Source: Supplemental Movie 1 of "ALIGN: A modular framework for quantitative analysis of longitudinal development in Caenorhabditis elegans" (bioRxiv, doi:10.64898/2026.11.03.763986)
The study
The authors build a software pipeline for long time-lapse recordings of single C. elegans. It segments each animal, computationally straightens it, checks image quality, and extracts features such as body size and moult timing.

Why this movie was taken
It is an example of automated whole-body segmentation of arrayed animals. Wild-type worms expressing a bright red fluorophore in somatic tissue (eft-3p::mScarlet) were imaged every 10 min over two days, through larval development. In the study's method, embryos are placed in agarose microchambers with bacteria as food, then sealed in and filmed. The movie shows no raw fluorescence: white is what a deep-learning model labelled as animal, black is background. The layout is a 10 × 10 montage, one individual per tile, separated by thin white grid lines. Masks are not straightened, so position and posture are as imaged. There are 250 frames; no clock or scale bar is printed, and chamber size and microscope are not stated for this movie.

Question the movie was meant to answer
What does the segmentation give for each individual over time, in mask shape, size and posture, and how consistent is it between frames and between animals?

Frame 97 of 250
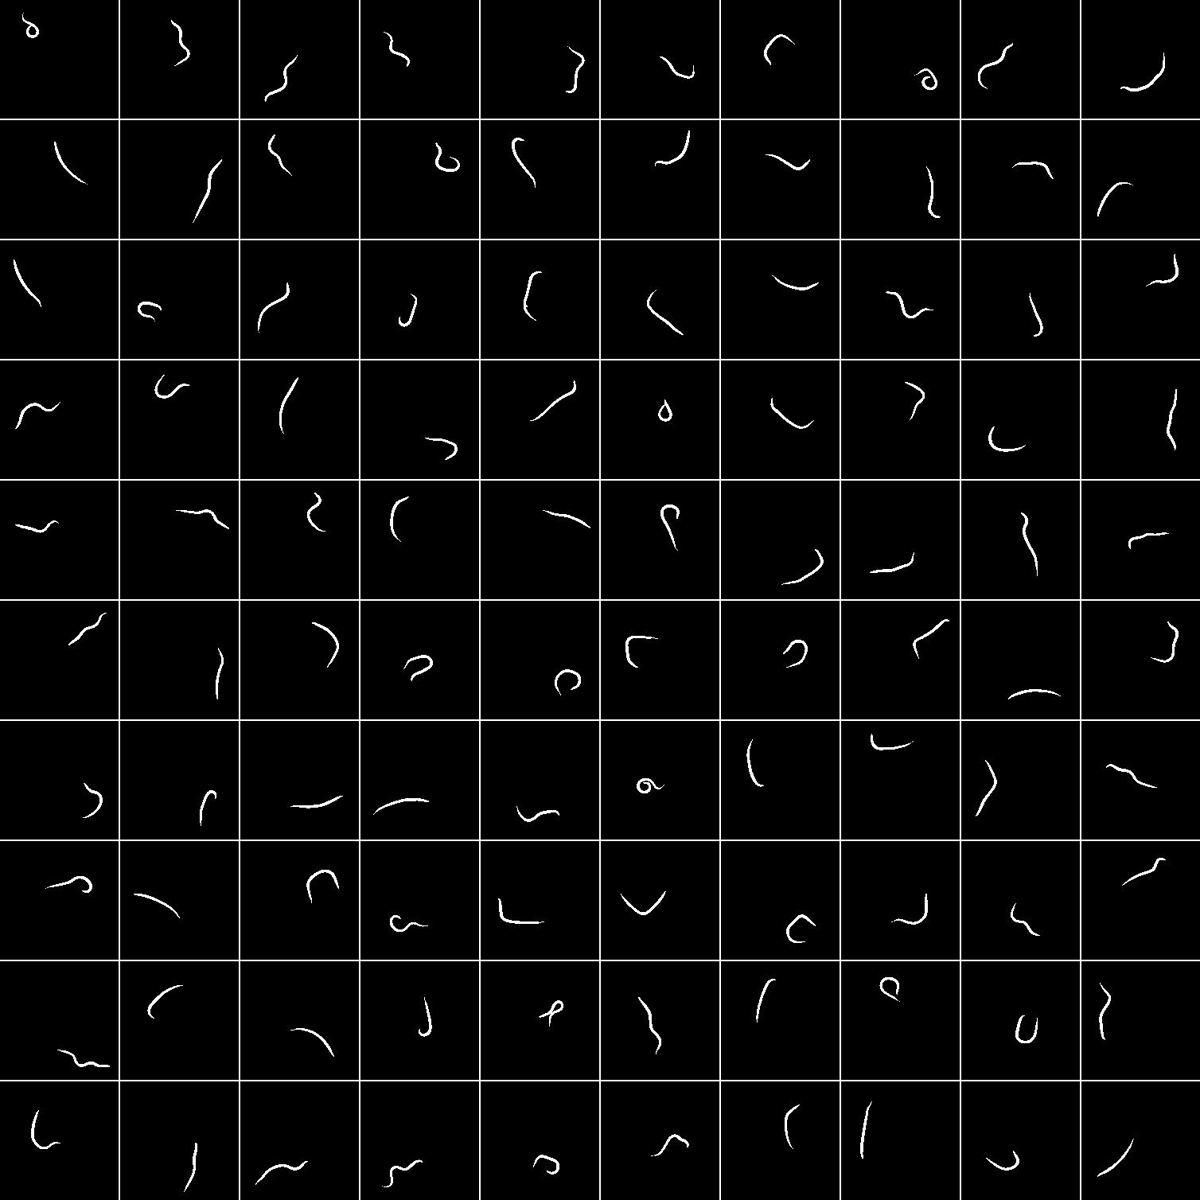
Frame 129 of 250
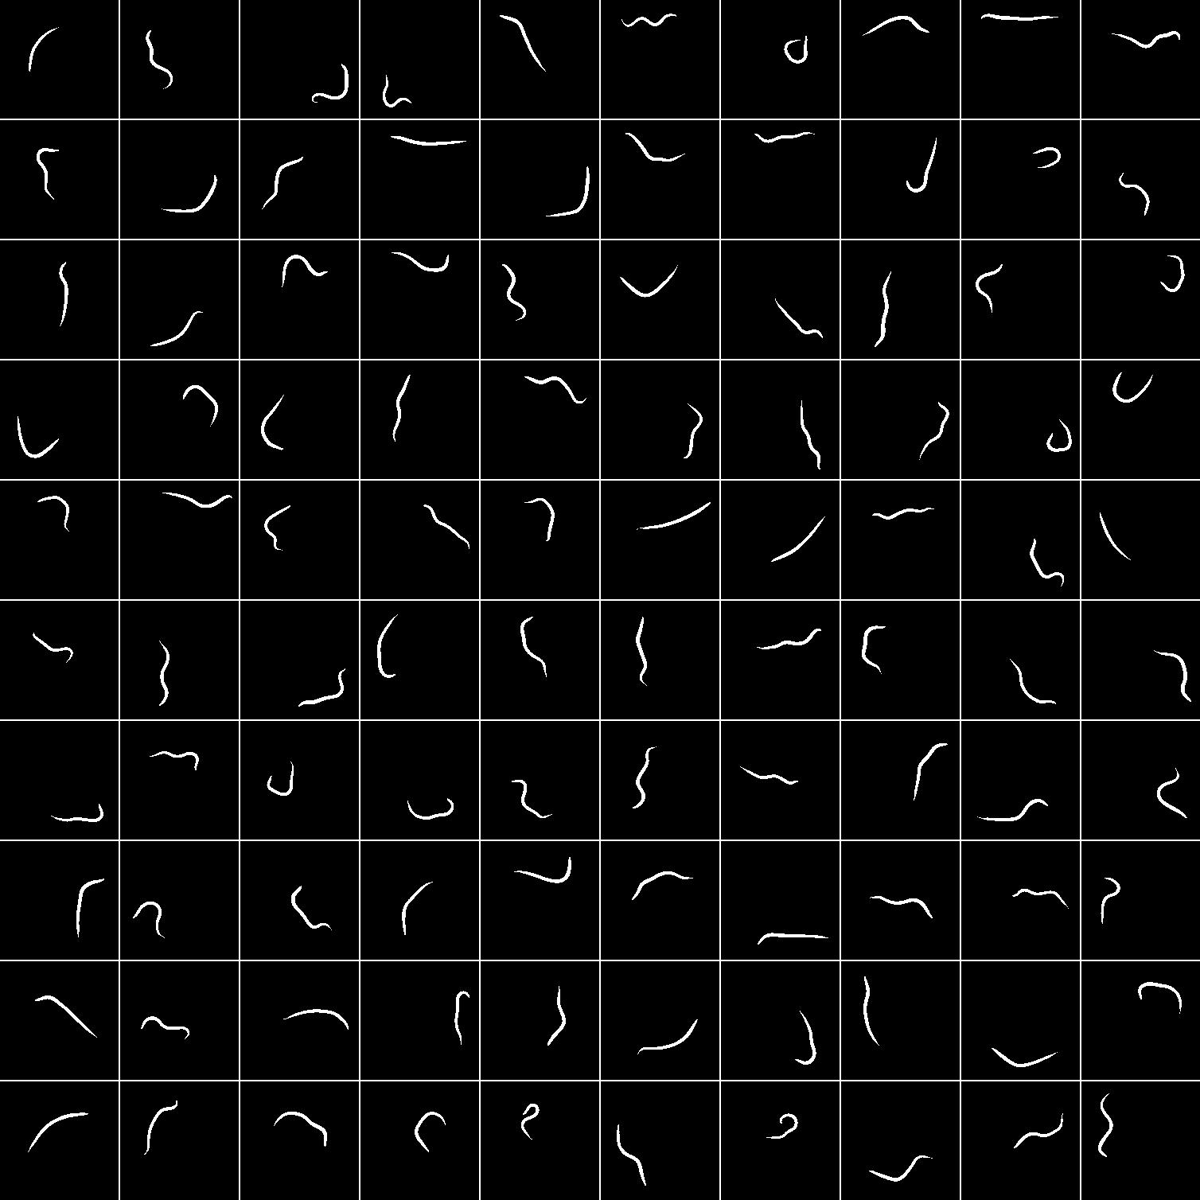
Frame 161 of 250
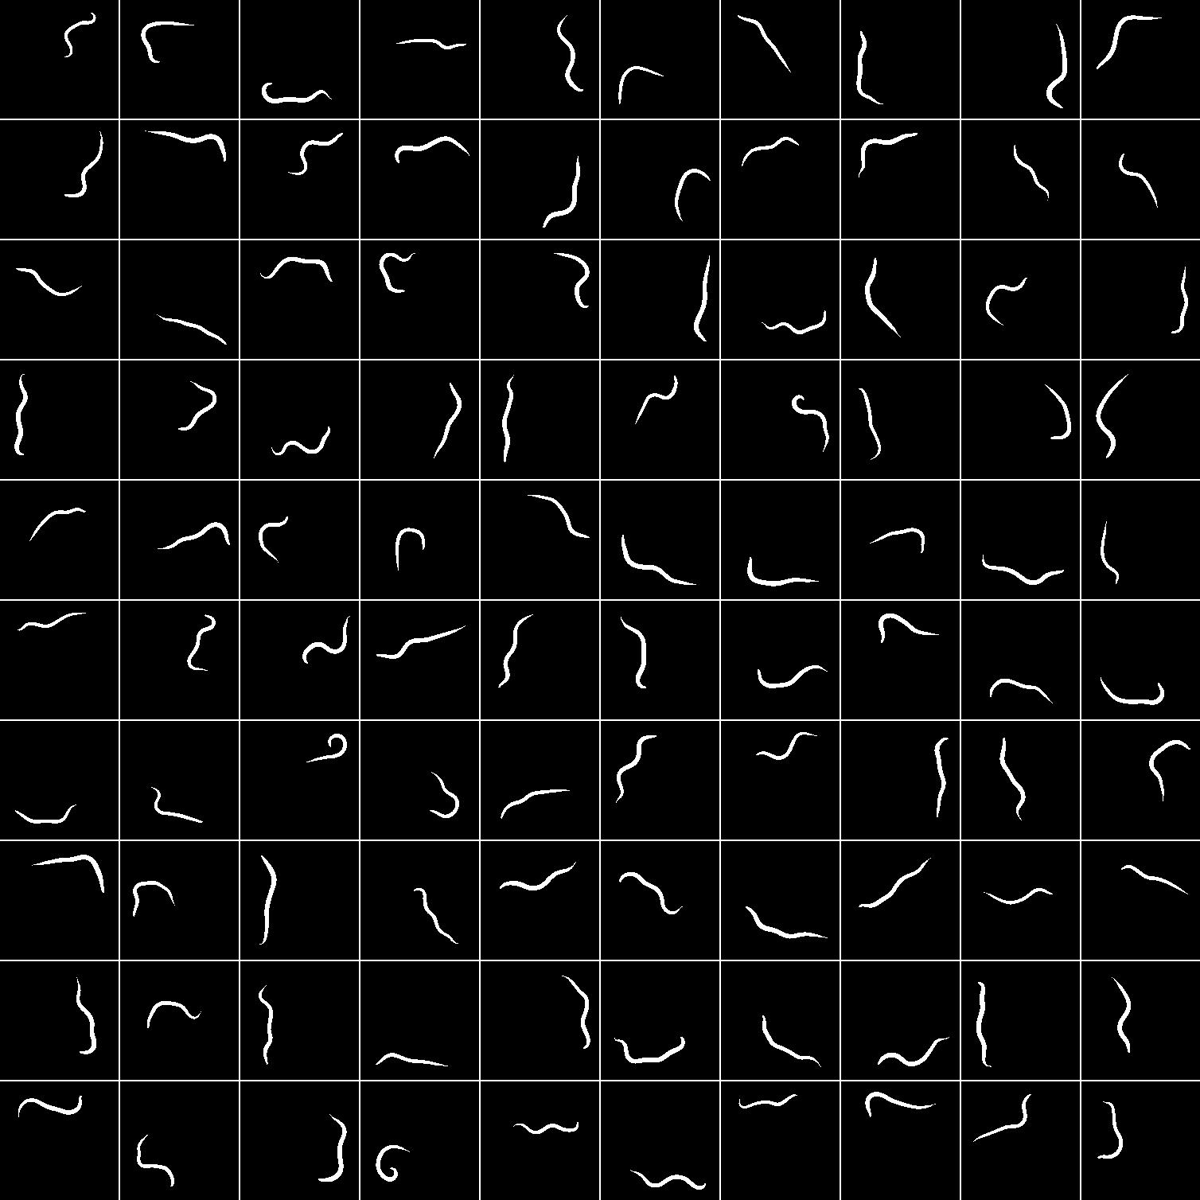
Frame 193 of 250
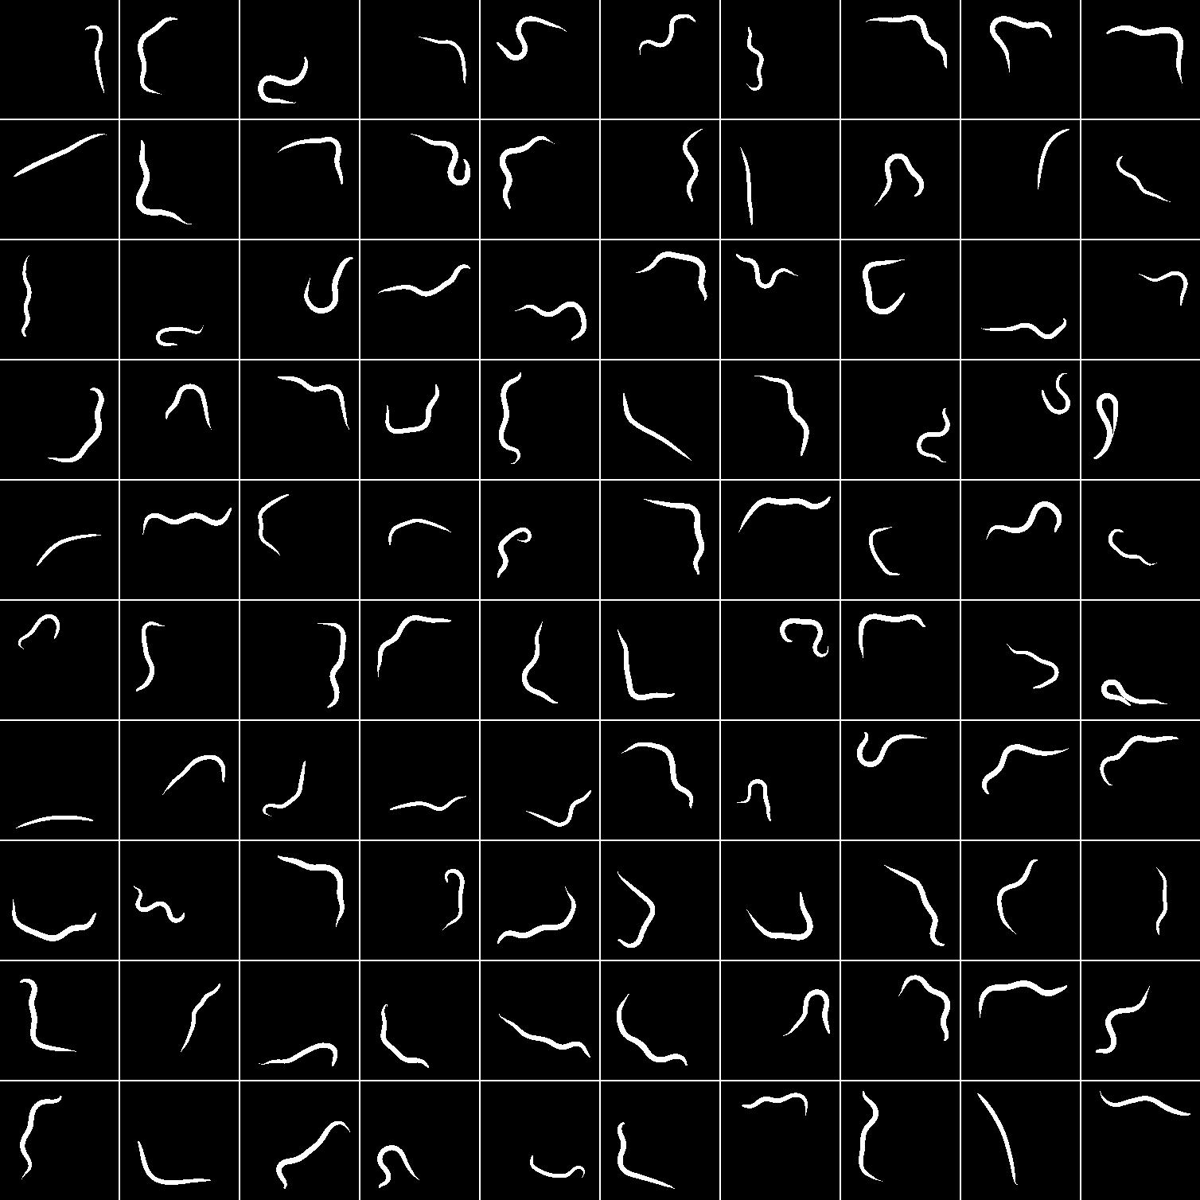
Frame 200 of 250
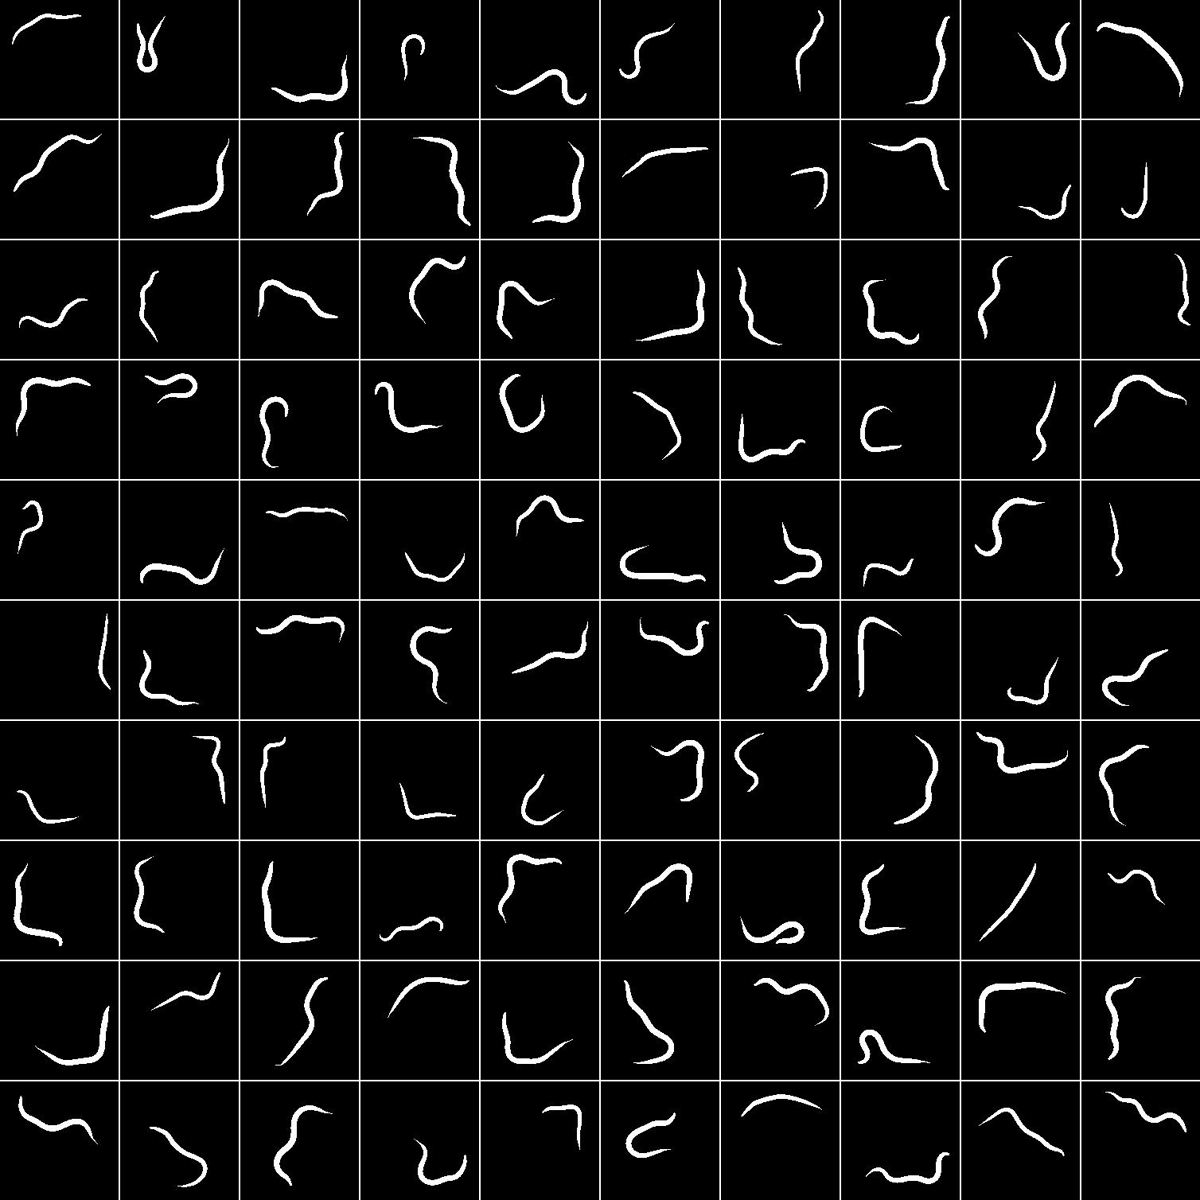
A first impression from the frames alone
The slow group does not simply run on a slower clock: its second stage is stretched most. Pauses in the notes fall near 12, 21, 27 and 37 h in fast animals and near 15.5, 29 and 38 h in slow ones. The first interval is therefore about 1.3 times longer, the second about 1.6 times and the third about 1.4 times. Uniform rate scaling would give equal ratios. A lengthened second stage is what the L2d (pre-dauer) alternative would produce, followed by a return to reproductive development. This is inference, because masks carry no stage marker.

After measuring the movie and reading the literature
Slow worms stretch their second larval stage most
In one movie, 25 of 100 supposedly identical worms grow slowly from soon after hatching, and all 25 lengthen their second larval stage proportionally more than their first (and probably more than their third), a pattern resembling that of underfed worms, so it does not by itself indicate a detour towards the dormant dauer form.

Do slow wild-type worms run the same programme on a slower clock? The 25 slow animals in this movie do not. The cause is untested: masks carry no stage marker, and no food or daf-d experiment can be run here.

Each tile gives a clean record of hatching and of growth plateaus followed by renewed growth, the signature of moults. Twenty-five of 100 animals form a slow group; 69 are fast and 6 lie between. Slow animals need 16.9 h for L1 against 13.1 h, and 13.5 h for L2 against 8.5 h: ratios of 1.29 (1.27-1.32) and 1.59 (1.54-1.64). All 25 stretch L2 more than L1 with a second moult detector.

The comparison with L3 is softer, because only four of 25 clean third-moult exits are filmed; on these the L2:L3 test gives p = 0.06. Using the start of the pause, available in 17, growth phases stretch 1.34, 1.67 and 1.40 times. L2 is probably the most stretched.

The pre-dauer detour is not needed. Slow animals already grow more slowly within hours of hatching (0.070 v 0.084 per h), and their relative deficit rises from L1 to L3 (1.31, 1.44, 1.57). They do not return to a normal pace after L2, and do not clearly stall after the first moult. In favour of L2d, L2 lengthens more than its growth slows, the M2 pause is longer, and size at M2 is most in excess. This cannot be settled without a marker.

Unequal stretching is published. Food dilution lengthens later growth phases more than L1 and hardly touches the first moult; eat-2 affects I2, M2 and I3 most. The first lethargus is unchanged here (2.07 v 2.05 h), as in dilution but not as in eat-2, so the match is partial. The source's eat-2 curve shows L2 stretched most when read by eye. Coupling of slow growth to long stages is also known.

Movie 2 gives weak support: animals with a late first moult tend to have a long L2 but not a long L3 (rho 0.47 and -0.10, n = 24), yet its slow animals differ among themselves.

Why a quarter of a nominal wild-type set is slow is open. Food, a mixed or segregating genotype and maternal effects all fit. The montage shows no clustering, but its order may not be chamber order. Passages and legends consulted do not mention the group; Figs 1-3 were not opened. The timing difference is real; it most likely reflects known nutritional or growth sensitivity of L2. An L2d reporter, added food and a daf-d background would decide.

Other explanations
1. Transient L2d (pre-dauer) passage. About 17%. For: L2 stretched beyond its growth deficit; longer M2 lethargus; M2 size excess (volume proxy +24%, v +10% at M1, +14% at M3). L2d can resume reproductive growth. Against: growth is slow from hatching; there is no return to normal, since L3 is about 1.4x longer with the largest growth deficit; no marked stall after M1 (first-hour log-area gain 0.18 v 0.20). L2d and low food are not exclusive.
2. A genetic or mixed subgroup. About 17%. For: non-overlapping L1 rates of slow and fast groups; 25 of 100 is a Mendelian quarter. Against: labelled WT; tile choice unknown; 6 intermediates. Unlike eat-2 in Fig. 5A, slow animals are not small at moults.
3. Uniform slower clock (e.g. cooler chamber). Below 3%: L2/L1 CI 1.18-1.28, 25 of 25 animals.
4. Artefact of missed moults, display or segmentation. Below 3%: plateaus are visible in raw traces; two detectors agree to about 1 frame after a constant 4-frame offset; Movie 4's moult markers (72, 117, 159-161, 219) give normal stage lengths like the fast group's.
5. Sex. Below 3%, established knowledge: males are rare and not this slow.

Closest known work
PMC9047341 (opened), the nearest: single-worm stage durations under diluted food, eat-2, temperature and daf-2; food and eat-2 stretch I2/I3 more than I1, daf-2 extends L2-L4 but not L1. Same: non-uniform stretching with L2 among the most affected. Different: imposed perturbations, luminometry. What is left as new is only that 25 of 100 nominal WT animals in one movie show this without a stated perturbation, with size measured.

PMC9170734 (opened by passages): inverse coupling of growth rate and stage duration keeps size uniform; persistent growth differences between individuals. Same: slow growers moult late at near-normal size. Different: the passages read do not isolate an L2-heavy slow group.

PMC13399346 (opened by passages): daf-2 lag at the start of L2 (L2lag). Different: no clear growth lag after M1 here.

PMC8312985 (opened by passages): crh-1 transient L2d with flp-8 marker. Different: marker-based, mutant, pheromone.

PMC8931370 (Filina et al., temporal scaling): not available; title seen only in another paper's reference list.

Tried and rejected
- Uniform time scaling: rejected for L1 v L2.
- Return to normal after L2: rejected; L3 about 1.4x longer and slowest in relative growth.
- Starvation lag after M1: not seen.
- Montage clustering: none.
- Tile 73 first looked like a 17.5 h L2; I had dropped a likely real moult near frame 136. It is an excluded intermediate and, corrected, speaks against the pattern.
- Detections at frames 244-245 were censored because they sit at the detector's edge; several slow animals have one.
- Gonad outline in Movie 2 as a stage marker: looks comparable at M3 in slow and normal animals; not quantified, not decisive.
- Two scripts failed and were rerun.

